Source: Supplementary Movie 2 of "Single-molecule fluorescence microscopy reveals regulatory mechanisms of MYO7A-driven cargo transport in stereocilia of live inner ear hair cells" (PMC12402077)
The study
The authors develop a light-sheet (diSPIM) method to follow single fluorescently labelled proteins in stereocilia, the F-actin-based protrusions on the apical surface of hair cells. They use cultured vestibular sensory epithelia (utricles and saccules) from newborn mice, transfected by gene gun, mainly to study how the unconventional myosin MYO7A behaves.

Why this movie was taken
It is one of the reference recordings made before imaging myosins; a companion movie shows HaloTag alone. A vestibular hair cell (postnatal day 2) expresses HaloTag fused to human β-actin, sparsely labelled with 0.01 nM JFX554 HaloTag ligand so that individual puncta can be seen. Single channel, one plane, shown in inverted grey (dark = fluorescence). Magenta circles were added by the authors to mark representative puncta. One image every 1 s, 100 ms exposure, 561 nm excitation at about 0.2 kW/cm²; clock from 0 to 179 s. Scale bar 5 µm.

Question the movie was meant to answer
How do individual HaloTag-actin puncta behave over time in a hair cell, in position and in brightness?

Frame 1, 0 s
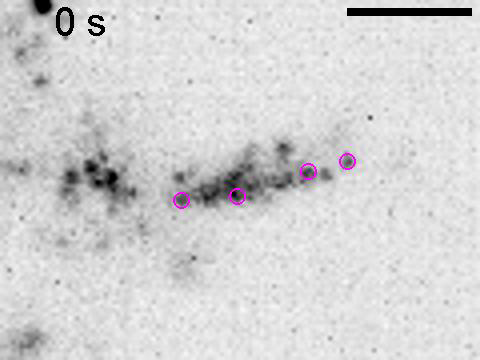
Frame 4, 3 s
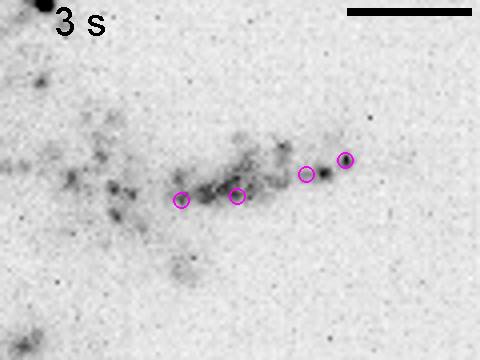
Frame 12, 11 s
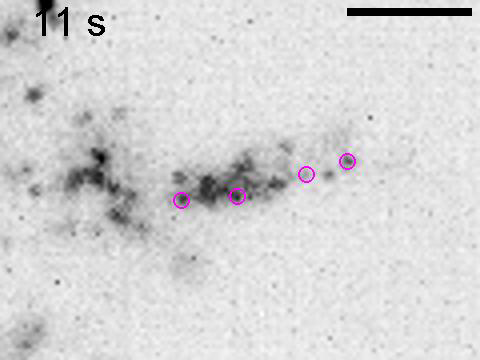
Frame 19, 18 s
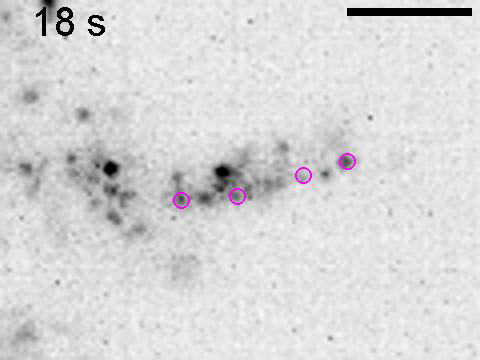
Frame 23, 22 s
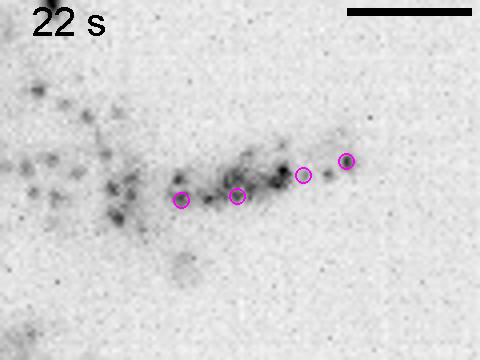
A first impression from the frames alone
HaloTag-actin puncta that hold position lie along the shafts, not only at the tips. Puncta that keep their place occupy the array from near its base outward: the two proximal circled sites, an unmarked basal spot held from 0 to 27 s, and an upper-edge punctum held from about 94 to 173 s. In earlier mouse utricle work (PMC4411292) the core was very stable and new actin was added only near the tips, so in a recently transfected cell filament-bound label should sit mostly at tips. Possible explanations are tips of short rows projecting onto the proximal array, filaments added to the sides while a P2 bundle widens, label bound to the shaft membrane or crosslinkers without being in the core, or overexpression. This is the clearest tension between the movie and the background, though one projected plane cannot tell these apart.

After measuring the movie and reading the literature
Single actin molecules hold still along stereocilia shafts
In one young mouse balance-organ hair cell, some labelled actin spots stay put for tens of seconds along most of the hair bundle, down to near its base; the source paper already plots this, and earlier work that saw actin on shafts as well as tips leaves room for it.

A hair bundle is a staircase of actin-filled rods. Earlier live imaging in mouse utricle found a stable core with turnover at the tips, so the first reader was struck by labelled actin holding still along the shafts and near the base.

What is missing comes first. This is one cell in one plane. No tip marker, 3D map or polymerisation-dead actin was imaged, so a shaft position cannot be told from the tip of a shorter row, nor filament incorporation from side binding.

The observation itself is real. The two basal spots and the distal spot end in single steps at 27, 33 and 28 s; the upper-edge spot runs from 94 s almost to the end. Of 610 linked tracks, 57 last at least 10 s, in five of six axial bins (18, 11, 16, 9, 3, 0). Jittered detections give ten, none reaching 20 s. In the free-HaloTag movie 2-11% of detections fall in such tracks against 49-72% for actin, though at tenfold higher dye.

Some results go the other way. By count, 63% of tracks last one frame. The single basal track over 40 s probably joins two emitters. Of 30 tracks of 20 s or more, 18 start after the first two frames, so they may be arrivals or dye recovery. Only 5 of 14 long tracks drift tipward while 9 do not, so I dropped co-movement as evidence of attachment. The MYO7A fragment without dimeriser also persists along shafts, so persistence does not prove polymerised actin.

The claimed conflict with earlier work is weak. The utricle study also saw weak uniform shaft label, and 18 of 40 bundles uniformly strong at 24 h; polymerisation-dead actin entered shafts. In developing cochlear cells new actin went to tips, then to the shaft periphery by 18 h. These cells had 16-24 h of expression. Dense tips appear in this paper too, at higher labelling.

Binding to the bundle cytoskeleton is the best reading (about 65%), by inference. Live puncta decay faster (13.9 s) than fixed ones (107 s), and the authors allow dissociation or transient binding.

The source paper already reports it: Fig 1f plots a root-to-tip kymogram of what looks like this cell, with arrows near the root. I found no dwell-versus-tip-distance plot in the passages read.

Verdict: confirmed, expected and already plotted. What remains is whether shaft dwell reflects side addition during vestibular widening, which needs a tip marker, 3D imaging and polymerisation-dead actin.

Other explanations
Tips of shorter rows projecting on the proximal array: about 35% that it explains a large share of proximal spots. For: P2 staircase, single plane, no tip marker. Against: only the broad spread of axial positions, which does not separate the two.
Transient or side binding to core, crosslinkers or membrane without polymerising: about 35% for a substantial share. For: faster loss live than fixed, late-starting tracks, MYO7A-HMM persistence, shaft entry of polymerisation-dead actin. Against: nothing measured here excludes it.
Overexpression forcing actin into shafts: untested.
Free diffusion: <5% for the long tracks; the free-HaloTag control is 2-11%, with the dose caveat.
Chance linking or crowding: <5% for the population, none >=20 frames in the null; real for individual mid-bundle spots and the basal 0-92 s track.
(Rivals overlap, so figures need not sum to 1.)

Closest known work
Nearest: PMC12402077 (opened, source): same data, kymogram and claim; nothing new remains except the axial tally of dwell in this one cell.
PMC4411292 (opened): mouse utricle EGFP-beta-actin; stable core with turnover at tips, weak uniform shaft label, 18/40 bundles uniformly strong at 24 h, G13R/G63D actin also in shafts. Differs: bulk fluorescence.
PMC12215623 (opened): early postnatal cochlear inner hair cells (P3-P6); EGFP-actin at tips first, then shaft periphery by 18 h. Differs: cochlear, bulk, no seconds-scale dwell.
PMC11643313 (not opened): its preprint.

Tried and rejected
Chance linking: rejected by jitter null. Free diffusion: rejected for long tracks by the free-HaloTag movie. Co-movement of spots with the bundle as evidence of attachment: tested and dropped, 5 of 14 tracks move tipward and 9 do not. Focus loss as cause of losses at 27-33 s: mild dip near 31 s, other spots persist; not fully excluded as a contributor. Registration failed in the last block (-43 px), discarded. First ring removal left white patches, replaced before site traces. First registration call crashed. Search for a zebrafish 'dynamic paracrystal' study recalled from memory found nothing relevant, not used; the reference-list lookup returned no match.

